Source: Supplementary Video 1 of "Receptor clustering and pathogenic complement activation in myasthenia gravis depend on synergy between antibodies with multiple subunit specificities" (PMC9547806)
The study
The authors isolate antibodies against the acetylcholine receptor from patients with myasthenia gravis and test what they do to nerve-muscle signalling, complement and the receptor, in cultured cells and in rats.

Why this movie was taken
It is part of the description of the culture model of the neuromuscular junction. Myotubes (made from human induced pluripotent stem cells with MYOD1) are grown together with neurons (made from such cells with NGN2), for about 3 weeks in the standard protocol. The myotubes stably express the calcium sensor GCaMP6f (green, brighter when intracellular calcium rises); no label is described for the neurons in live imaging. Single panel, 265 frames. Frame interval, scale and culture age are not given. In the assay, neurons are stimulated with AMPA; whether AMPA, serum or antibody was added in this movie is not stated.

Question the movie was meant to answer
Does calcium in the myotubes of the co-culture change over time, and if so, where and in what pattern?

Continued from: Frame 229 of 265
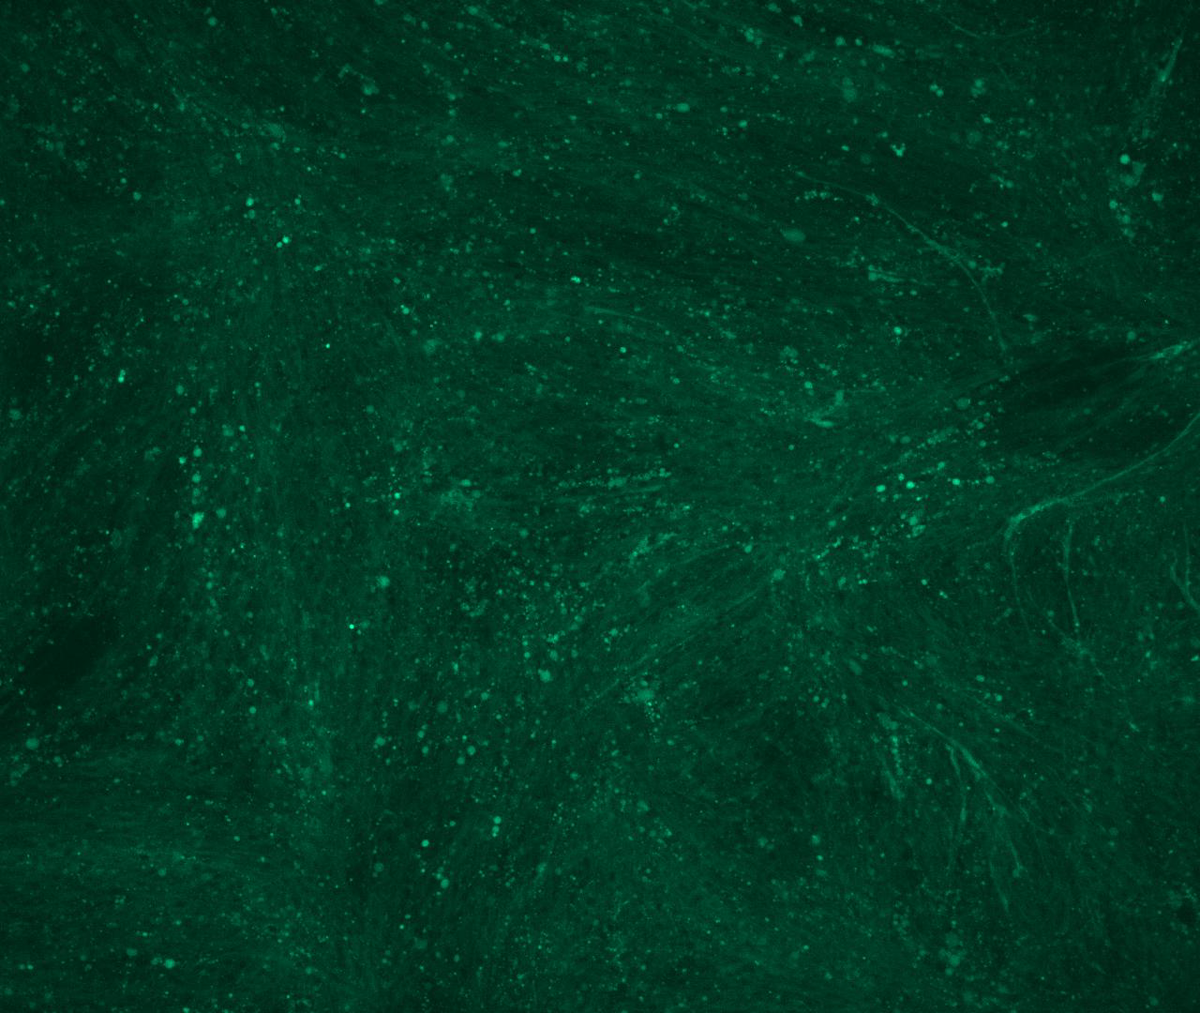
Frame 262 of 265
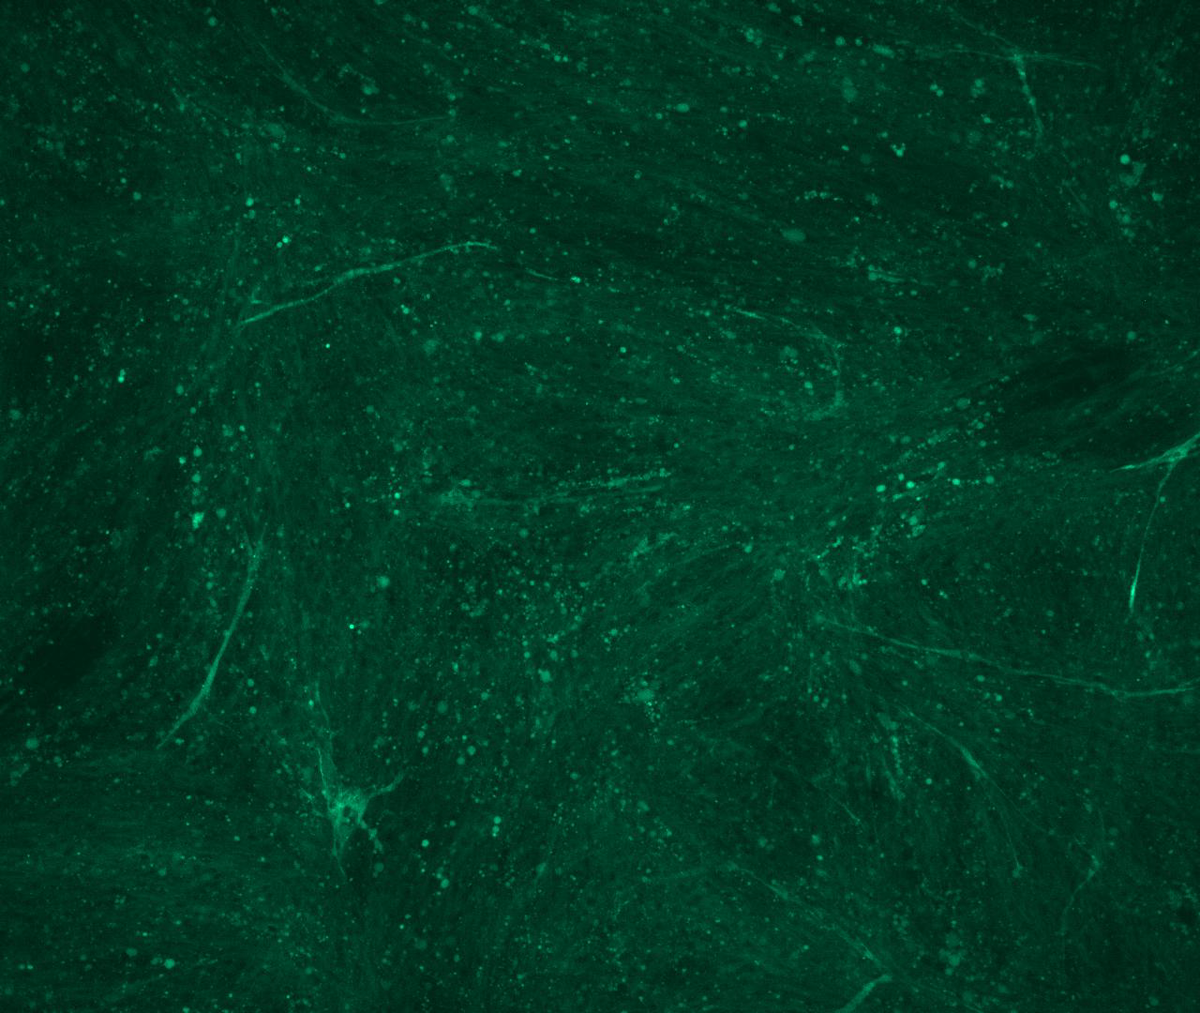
The myotubes converging on the knot release calcium as a group three more times, at 231 to 232, 237 to 238 and 252, each clearing within a few frames. The first two recruit a limited part of the fan; the one at 252 fills most of it within one frame interval, nearly as widely as at 138. The intervals stay uneven, so this is recurrent recruitment rather than a steady pacemaker, and the fibres still refill and release after many rounds.

Between these events single fibres and small sets take turns. At 235 several fibres just below the knot rise with a long fibre left of the vertical bundle. A curved fibre below the centre peaks at 240, a spindle-shaped cell near the margin fires intensely at 245, the upper-region set seen at 93 and 222 recurs in part at 247, and fibres running from below the knot to the margin light at 257.

Fibres within the upper vertical bundle light at 240, supporting weak drive rather than lasting refractoriness there. By 262 a branched cell at its foot is up, the one seen at 121 and 165, so it fires repeatedly.

The movie shows both asynchronous and synchronous release, but without a receptor block or silenced neurons it cannot show which signals crossed a synapse.

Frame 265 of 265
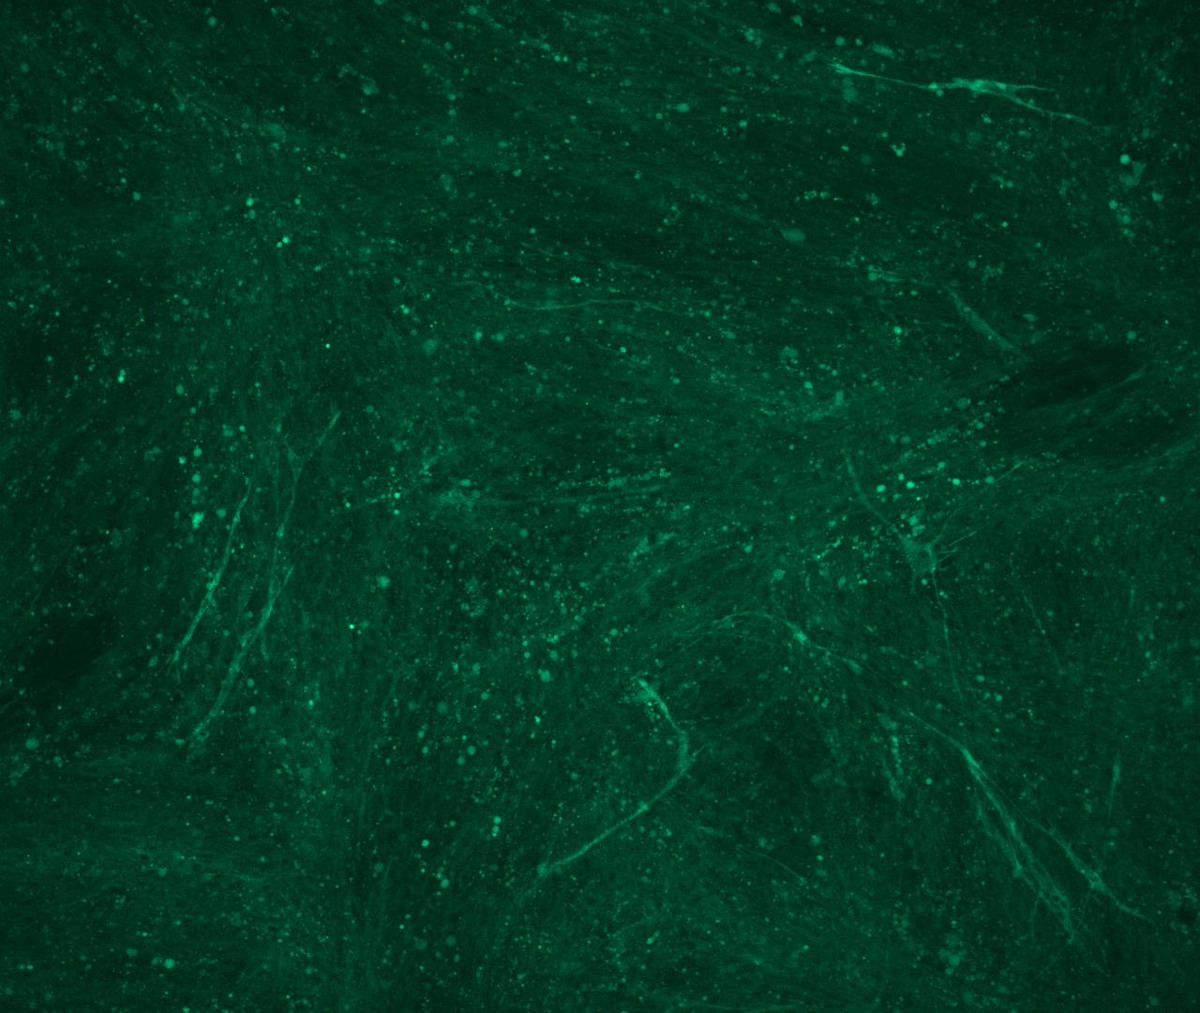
The myotubes finish with individual cells releasing calcium, clearing it within a frame or two and handing over to others. The branched cell at the foot of the vertical bundle fades at 263 and is gone by 264, while a fibre left of the bundle holds through 263 before falling. Fibres near the upper-left hub and a long one in the upper region flare at 263, and at 264 the culture is nearly quiet.

Then, within one frame, separated cells rise: fibres left of the vertical bundle (neighbours of the one just cleared), a curved fibre below the centre, a branched cell at the knot, strands below it, and a branched fibre in the upper region. Contact coupling could hardly link them. This many active cells is toward the upper end of the ordinary range, so coincident intrinsic firing is enough, though a weak neuronal burst could add to it. The knot itself has not fired as a group since 252. Release and clearance therefore still work, though nerve dependence remains untested here.

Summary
These human myotubes use GCaMP6f to report cytoplasmic calcium. In muscle generally, acetylcholine or intrinsic excitation depolarises the membrane, the sarcoplasmic reticulum releases calcium, and SERCA pumps retrieve it. The movie shows the calcium changes; their molecular steps are inferred.

From frames 1 to 48, individual fibres rise and clear calcium asynchronously, some repeating every two or three frames, and fibres at the right-hand knot fire as a group at 16 and 46. The slow early dimming is partly bleaching, because round bodies also lose about a quarter of their signal by 22. After a faint start at 48, hundreds of fibres respond at 49. The centre falls from 50; the upper-left hub and the outer flank of the vertical bundle still rise at 50, and nearly all have cleared by 58. Round bodies in the quiet upper region hold steady through this, so illumination did not cause it.

Afterwards sparse, brief releases move between cells until 265. The knot fires together again at 84, 100, 138, 164, 196 and 252, and more weakly at 172, 206, 214, 232 and 238, without regular spacing. Recovery and renewed responses argue against lasting overload.

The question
Calcium clearly changes, in three patterns: asynchronous release in single cells throughout, one near culture-wide transient (rise at 49, decline at 50–58), and recurrent group release in local sets, above all the knot. The wide event fills the central, left and lower bundles but recruits few cells in the upper region and the lower corner near the margin.

The movie answers this clearly for presence, location and broad pattern, but only partly for timing and size: the frame interval is unknown, most of the onset fits within one interval, peaks saturate, and cells repeating every two or three frames may be undersampled. It does not identify the cause, because neurons are unlabelled, additions are unstated and no blocker is shown.

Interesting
First, the knot fires thirteen times besides the wide event, and the strong events share largely the same fibres. Its events are not reliably preceded or accompanied by extra firing elsewhere, so the drive looks local: dense innervation by few axons, or coupled muscle. An upper-region set (93, 222, part at 247) and the arch (195, 224) also recur. Recurrence is well supported; the cause is open. Faster imaging with neuronal silencing, receptor block or gap-junction block would separate these.

Second, the hub and outer vertical bundle join the wide event late, and the vertical bundle clears somewhat slowly, yet both stay mostly quiet afterwards, although some fibres there fire at 94–95 and 240. They may need stronger input. I am moderately sure of the difference, less of the cause, since thickness and saturation interfere. Graded neuronal stimulation with unsaturated imaging would test it.

Third, strong calcium release leaves fibres without clear shortening, and round bodies keep their places across the movie. Contractile machinery may be immature, or the fibres firmly anchored. Confidence is low, because brief twitches could be missed. Fast transmitted-light imaging, force measurement and sarcomere staining would help.

